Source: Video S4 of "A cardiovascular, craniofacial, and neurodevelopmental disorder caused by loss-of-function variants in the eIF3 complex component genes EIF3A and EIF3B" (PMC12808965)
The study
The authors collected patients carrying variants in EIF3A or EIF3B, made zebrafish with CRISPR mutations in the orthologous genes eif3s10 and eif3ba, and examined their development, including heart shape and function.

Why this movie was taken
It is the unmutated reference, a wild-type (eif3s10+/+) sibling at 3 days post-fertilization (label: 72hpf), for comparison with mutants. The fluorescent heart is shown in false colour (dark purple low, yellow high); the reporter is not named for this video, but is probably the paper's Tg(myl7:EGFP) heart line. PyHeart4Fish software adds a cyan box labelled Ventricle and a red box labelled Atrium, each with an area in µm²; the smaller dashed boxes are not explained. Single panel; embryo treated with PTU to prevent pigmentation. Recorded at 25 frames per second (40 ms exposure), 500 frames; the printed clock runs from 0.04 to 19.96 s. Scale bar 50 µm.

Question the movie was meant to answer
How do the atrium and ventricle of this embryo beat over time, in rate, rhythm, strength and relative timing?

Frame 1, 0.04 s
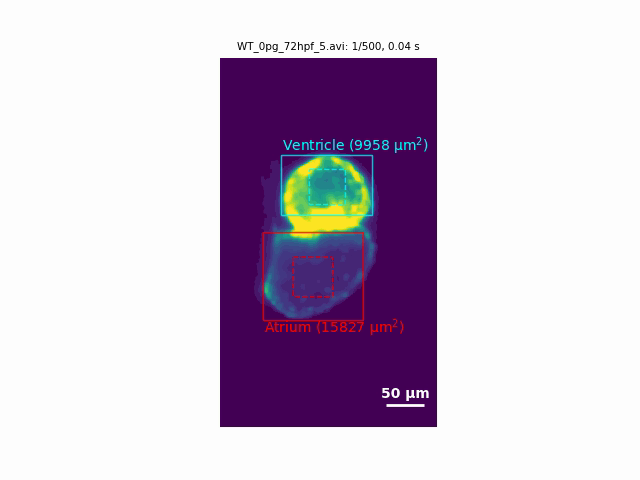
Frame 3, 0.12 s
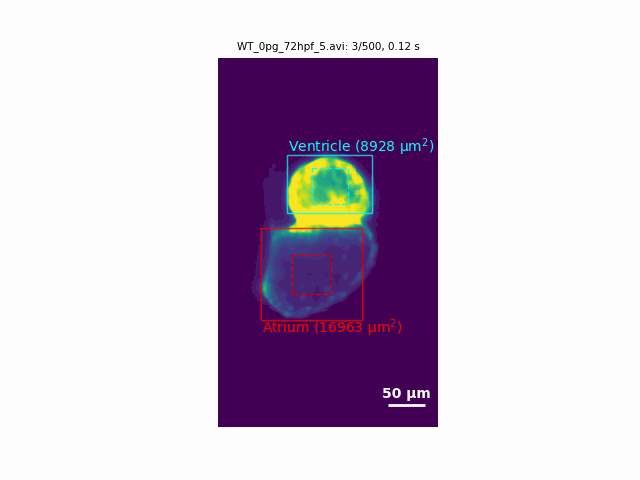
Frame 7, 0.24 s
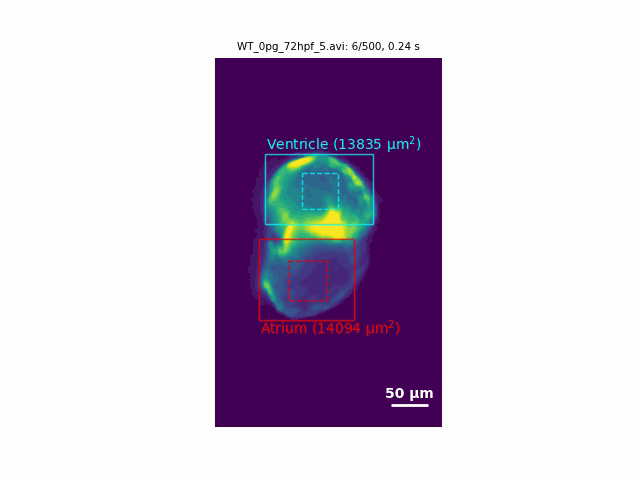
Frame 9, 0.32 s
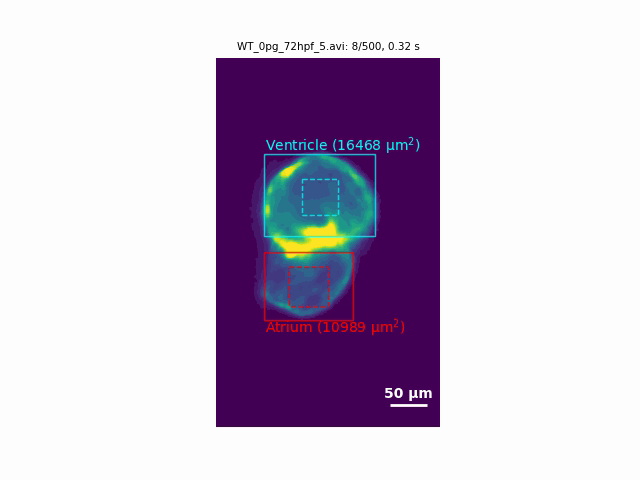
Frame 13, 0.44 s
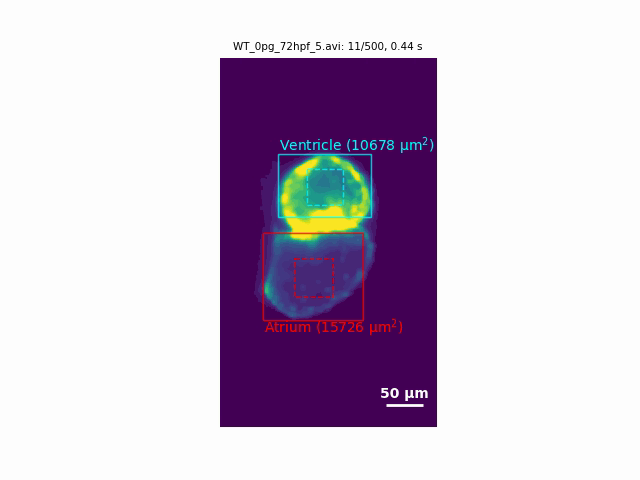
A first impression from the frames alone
Summed chamber area stays nearly constant while the junction shuttles like a piston. In the frames, ventricular box area swings about 47% and atrial box area about 33%, yet their printed sum stays near 25,400-28,800 µm² across the sampled frames with valid tracking. Examples are 25,403 at 3.84 s, 27,457 at 0.32 s and 28,767 at 4.00 s. The outer ends of both chambers barely move while the junction travels. The sum is lowest near ventricular end-systole and highest during transfer. Adult mammalian hearts are known to work partly this way, with movement of the valve plane exchanging volume between chambers. I infer that this 3-day heart, before the chambers are fully looped and valved, already behaves partly as a near-constant-volume pump in which ventricular shortening re-expands the atrium. The notes mention suction but not this conservation. Boxes are not volumes, and they leave out the canal.

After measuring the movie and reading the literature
Fish heart chambers swap size; outline barely changes
In one 3-day zebrafish heart the two chambers grow and shrink in mirror image while their boundary slides about 40 µm, so the outline area changes only about 8%, but this does not show that the heart's volume stays constant or that the ventricle pulls the atrium open.

What could not be tested comes first. No movie opened offers a clear atrial beat without ventricular contraction, a flow or pressure record, or true volume, so the claim that ventricular shortening refills the atrium at constant volume is undecided.

The area pattern itself is real. This wild-type movie contains 500 distinct images. With the outline segmented separately from the software's boxes, the ventricle swings about 8,660 µm², the atrium 7,620 µm² and their sum only 2,380 µm², about 8%. Averaged over 33 beats, the sum is lowest within 40 ms of the smallest ventricle and highest as the atrium empties into it. The junction slides about 40 µm along a 228 µm heart whose length changes 6-7 µm. Magnification does not follow the beat, but frames are cropped afresh at least sideways, so a shift of the whole heart could be hidden.

The pattern holds by both outline and printed boxes in 3 of 6 hearts: this one, wild type mmc10 and slow mutant mmc7. In mutant mmc8 the outline agrees, but printed sums run from 19,833 to 30,820. Two feebly beating mutants, mmc9 and mmc11, lack it, with motion near segmentation noise. It is therefore neither universal nor a marker of health.

Several measurements weaken the mechanical reading. Treating each row as a disk, the total varies by 0.41 of the ventricular swing here and by about half in mmc7 and mmc8. Atrial regrowth coincides 97% with ventricular shrinkage, but cutting a nearly fixed outline at a moving line makes that partly automatic, and mmc9 still scores 86% despite almost no correlation. Higher thresholds also made the total swing, though by losing the dim atrium.

The source paper reports rate and arrhythmia and plots alternating traces in Figure 4E, without a sum or junction motion; mmc14, listed as the article plus supplement, was not opened. The nearest paper opened already calls zebrafish embryo chamber areas 'expected mirror-image', and light-sheet work plots an oscillating total of both chambers. In humans total heart volume falls 4-11% in systole, with valve-plane motion drawing blood into the atria. What remains new is a measured area residual and junction travel in a few 3-day hearts.

Verdict: observation confirmed in this heart; ordinary alternation is the best explanation (about 75%), and piston-driven atrial refilling is possible but untested (about 15%). Modest interest.

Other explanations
1. Ventricular shortening actively draws the atrium open (valve-plane piston): about 15% as the main cause. For: regrowth is simultaneous with ventricular shrinkage and heart length is nearly fixed. Against or untested: venous filling of a relaxing atrium gives the same traces; no isolated atrial beat, flow or pressure was measured.
2. Per-frame display cropping or scaling: under 5% for constant length or area (scale constant to about 1%); still open for a shift of the whole heart.
3. Box artefact: rejected as the whole cause, since outlines agree in the main movie, mmc10 and mmc7; but boxes fail in some frames (frame 19) and disagree with the outline in mmc8.
4. Projection hides volume change: partly true (0.30 in area against 0.41 in the volume proxy, same segmentation).

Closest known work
Nearest, PMC6826023 (opened): embryonic zebrafish chamber areas show 'the expected mirror-image contraction and relaxation patterns of the atrium and ventricle'. Same: reciprocal areas. Different: no sum or junction motion in the passages read.
PMC8221393 (opened): light-sheet volumes at 2-5 dpf; inverse chamber curves; at 4 dpf the total is plotted and is 'oscillating during pumping' about 9.5×10^5 µm³. Same: total of both chambers through the beat. Different: true 3D; no piston or conservation argument in the passages read.
PMC7380006 (opened): human total heart volume falls 4-11% in systole; valve-plane motion draws blood into the atria. Same: the concept. Different: adult human.
PMC10126419 (opened): the software; no summed area in the passages read. PMC10283270 (opened): cell tracking at 3 and 7 dpf; no conservation argument seen. PMC4328963 and PMC7052588 (abstract openings only): mammalian valve-plane pumping.
What is left as new: only the measured small residual of summed area and the relative junction travel at 3 dpf, in a few hearts.

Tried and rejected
Higher thresholds made the main total swing strongly, through loss of the dim atrial interior. The same fault in WT mmc10 first gave sum/ventricle ratios of 1.34-1.71 and positive r (0.26-0.77), until the atrium was filled by convex hull; the printed boxes support the corrected result. My box-edge detector was off by several percent or more in many frames, so its statistics are not used. A search for a common pixel unit in printed areas failed. The 73 µm junction travel in mmc8 is not relied on: the bright band spreads into the contracted atrium and may mislead the row split. Seeking missing ventricular beats, mmc9 and mmc11 moved too little (swings 551-1,334 µm² against totals varying 1,454-1,693). Percent constancy does not mark a piston: these feeble hearts also vary only 10-11%.
Correction: my first version counted 4 of 5 repeats; the right count is 2 of 5 by both measures, plus mmc8 by outline only.

